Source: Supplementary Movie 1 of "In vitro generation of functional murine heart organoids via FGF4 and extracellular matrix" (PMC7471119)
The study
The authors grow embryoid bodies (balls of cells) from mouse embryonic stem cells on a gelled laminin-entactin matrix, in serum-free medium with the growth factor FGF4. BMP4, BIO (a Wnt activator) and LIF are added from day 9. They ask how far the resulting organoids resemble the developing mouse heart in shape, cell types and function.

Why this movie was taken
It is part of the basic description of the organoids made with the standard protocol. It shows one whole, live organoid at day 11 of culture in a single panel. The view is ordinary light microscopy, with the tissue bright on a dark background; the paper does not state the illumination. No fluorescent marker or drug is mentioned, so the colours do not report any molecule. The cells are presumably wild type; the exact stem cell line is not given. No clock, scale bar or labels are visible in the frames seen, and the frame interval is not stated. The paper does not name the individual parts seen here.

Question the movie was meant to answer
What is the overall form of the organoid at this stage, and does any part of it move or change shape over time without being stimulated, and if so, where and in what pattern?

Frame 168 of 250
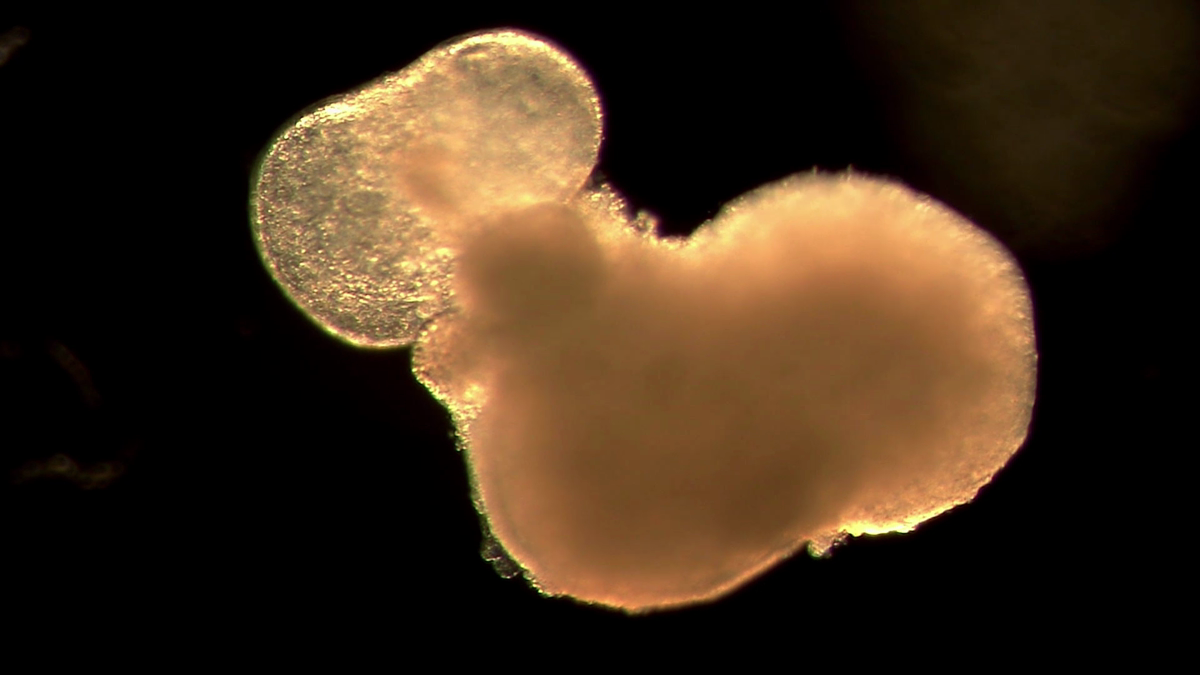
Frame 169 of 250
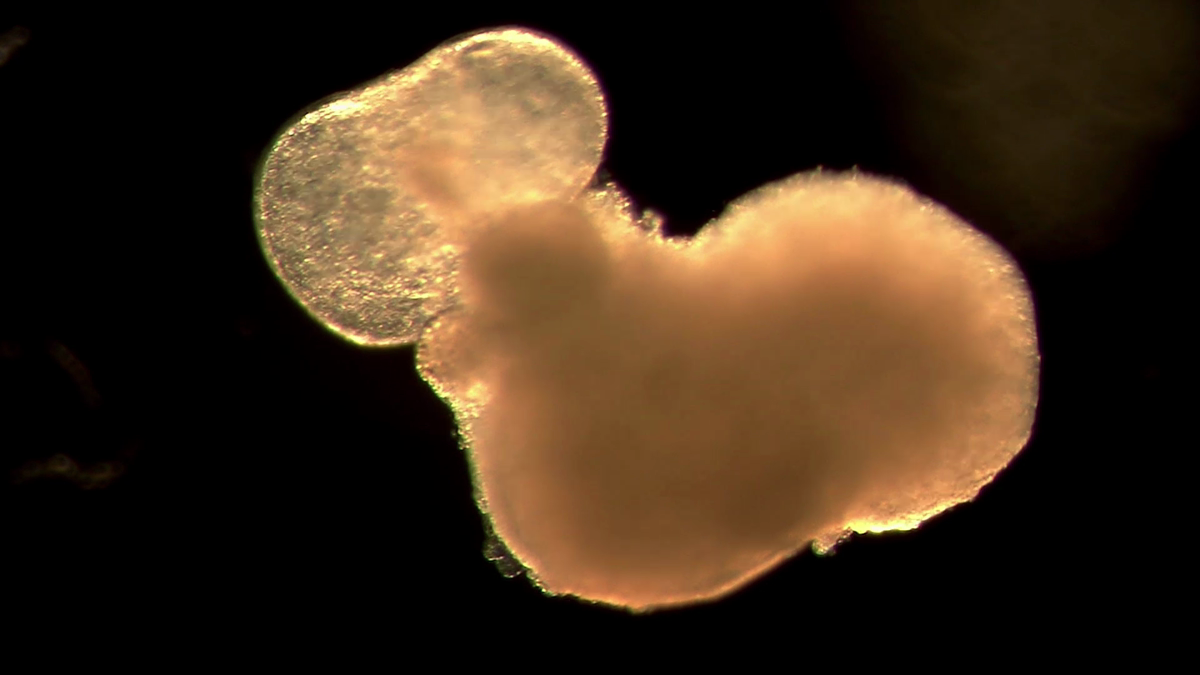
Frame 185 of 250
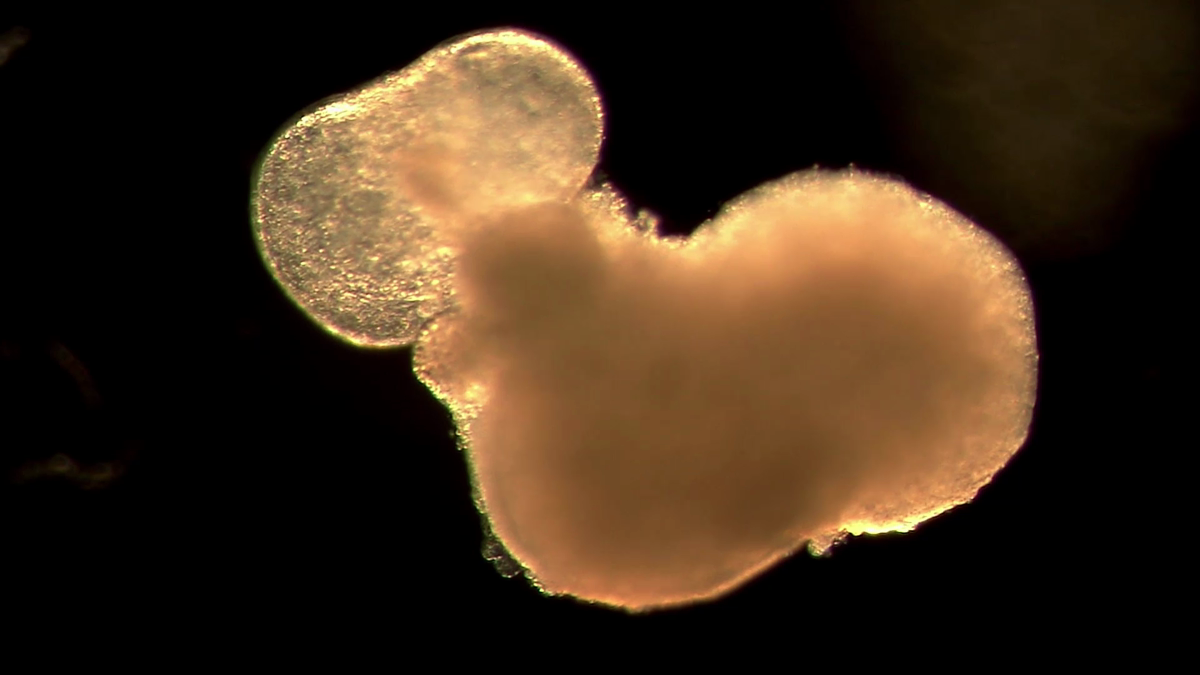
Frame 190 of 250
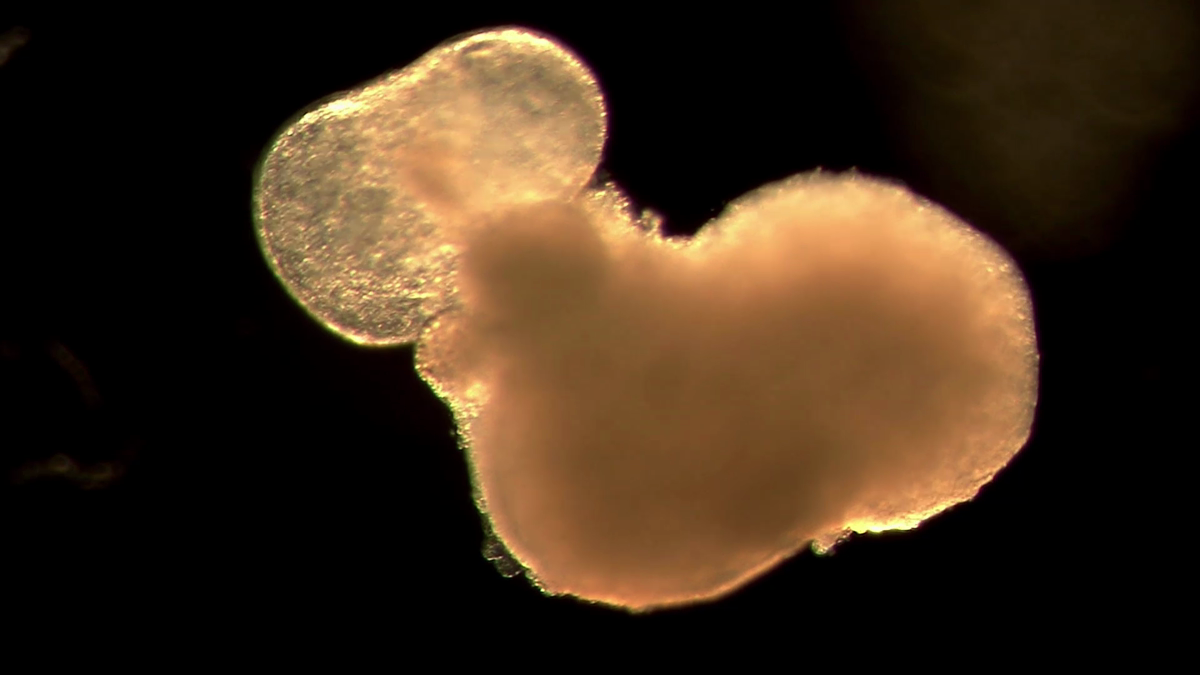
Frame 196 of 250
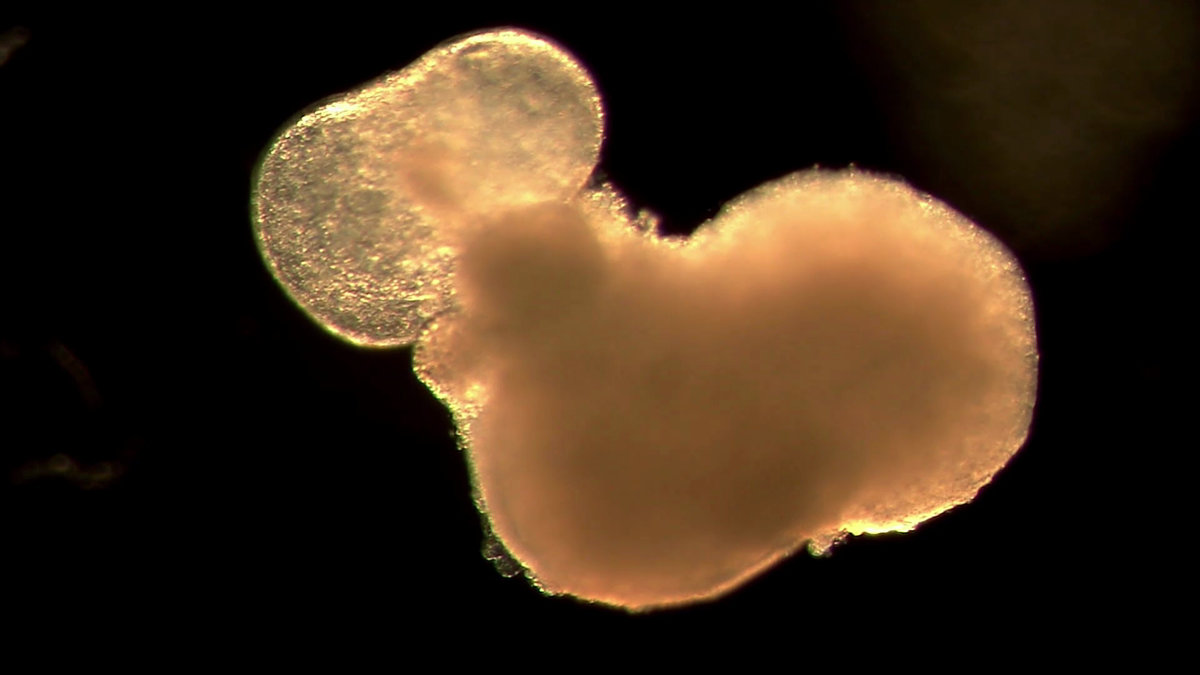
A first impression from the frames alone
The beat interval changes in one step, not gradually, and stays short. Dips come about 14-17 frames apart up to frame 168, then about 10-12 apart to the end. The first short interval (168 to 178) is already at the new value, with no run of intermediate intervals, and the kymograph shows the same crowding of strokes. A one-beat change that persists for eight beats looks more like a switch between two pacing states than slow warming. The intervals shorten by about a quarter, not by half, so simple release from 2:1 block does not fit. The visible sequence still begins in the same lobe. A leading cell group may have changed its own firing mode, or a hidden neighbouring group may have taken over and entered through the same path. Playback or splicing is less likely because stroke width does not visibly change, but the file has no clock.

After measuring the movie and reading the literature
Heart organoid's beating speeds up part-way through recording
In one unstimulated mouse heart organoid the wait between beats shortens by about 30 per cent within one to three beats and stays short for the last seven of 17 intervals, but a single change in a clip with lost frames and no clock cannot show that the cells switched between two pacing states.

A ball of heart tissue grown from mouse stem cells beats by itself, and the claim is that its rhythm jumps once from a slow to a faster setting. Two needed tests cannot be run: the file carries no real times, and this organoid has no voltage map. A third, against correlated rate wandering, came out partly against the claim: a random walk gives a step this good 13% of the time, plain 1/f noise under 1%. So a switch between two states is not shown.

What is seen is a shortening. Displacement of the sac, neck and dense lobe gives 17 intervals. The last 7 are all shorter than the first 10, averaging 10.8 against 15.3 frames, 29% less. A step near frame 168 beats a straight line, but a change spread over one to three beats fits as well, and late intervals range from 9.8 to 12.3.

The timebase is faulty, which the first reading missed. Some frames nearly repeat and others are missing. Skips in strokes are about as common before as after: 9 of 77 steps against 7 of 48. Correcting in four ways, from a tally made by hand, leaves the ratio at 0.70-0.72, though in one version a late interval overlaps the early range. Relaxation is not faster afterwards: -0.21 against -0.23 px per frame, and 3.1 against 3.3 frames to reach 80%. Before a stroke the sac is less relaxed than in any of the 11 earlier strokes in 6 of 7 later ones; the stroke at 189 is an exception. Two sharp late-rest drops, at 187-188 and 196-197, may hide skips. On balance the heart cycle itself shortened, with some 10% doubt.

The rim of the dense lobe leads in 18 of 18 strokes. This does not identify the pacing cells: about ten frames per beat cannot separate one group firing faster from a neighbour taking over. Sudden disturbance is also open; steady warming and 2:1 block fit poorly.

The paper uses this movie only for spontaneous beating, and I found no rate change reported in the text passages, Figs 1, 9 and 10, the review file or the Reporting Summary. No other movie repeats it: 0 of 2 with usable timing. The nearest opened work shows spontaneous, abrupt changes of pacing site with fluctuating intervals in mouse cardiomyocyte cultures. What is left as new is one filmed instance in one organoid. Minutes of timestamped, temperature-controlled recording with voltage mapping in several organoids would be needed for more.

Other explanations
1. Correlated random wandering of rate that looks like a step. For: random-walk null p = 0.13 for a step this good; known long-range correlation; finding chosen after viewing. Against: independent or plain 1/f noise rarely does it (p below 0.01). About 0.4; this is one form of the best explanation.
2. Sudden outside disturbance (light, bath movement, touch). For: would be abrupt. Against: none seen. Untestable here; about 0.15.
3. Gradual warming. For: slow position drift; one tail of the correlated-noise tests. Against: a line fits worse; slope within the first ten intervals -0.15 and within the last seven +0.04 frame per beat. About 0.1.
4. Lost frames or playback change. For: skips in both parts, slightly denser later (9/77 and 7/48 steps); two abrupt late-rest drops. Against: relaxation slope unchanged; loss of four to five frames per beat confined to rest would be needed. About 0.1.
5. Splice. Against: no break in debris or cloud at 160-180 beyond the 60-frame keyframe-like peaks. About 0.02.
6. Release from 2:1 block. Against: ratio 0.71, no grouped beats. Below 0.03.

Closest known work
Nearest, opened: PMC9541716, murine ventricular cardiomyocyte cultures. Same: unstimulated tissue, fluctuating intervals, abrupt switching of the site of origin, take-over by another region. Differs: flat cultures on electrodes; no single sustained rate step is the claim. Left as new: only that a sustained, roughly 30% shortening within one to three beats was filmed in one mouse heart organoid.
PMC7770336 (opened): rat and human right atrium, leading site jumps between two clusters as rate changes; differs: drugs and mapping.
PMC8178324 (opened): variable intervals in mouse primary and human ES cardiomyocyte clusters; differs: no step in passages read.
PMC6773847 (opened): beat-rate variability of ES and iPS cardiomyocytes; differs: drug study.
PMC4735644 (abstract only): imposed electrical conditioning changes autonomous rate.
Eight searches found no report of a one-step sustained rate rise in a mouse heart organoid; that is weak evidence of absence.

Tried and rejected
First time-warp fixed rest level from frames still relaxing in late beats and fitted poorly there; replaced by free level and gain. Raw frame difference cannot show lost frames at rest. Debris and cloud gave no independent clock. The averaged rest level of a check compared different ages after a stroke; replaced by the last frame before lobe onset, which weakens 7 of 7 to 6 of 7. Weak lobe dip at 168 coincides with a lost frame. Larger late lobe dip (3.1-3.4 px against 1.9-3.1) set aside because of frame sampling and drift. Movie 2 tracking too coarse. Independent-noise p of 0.01 is not kept as proof of a switch after the correlated-noise test.

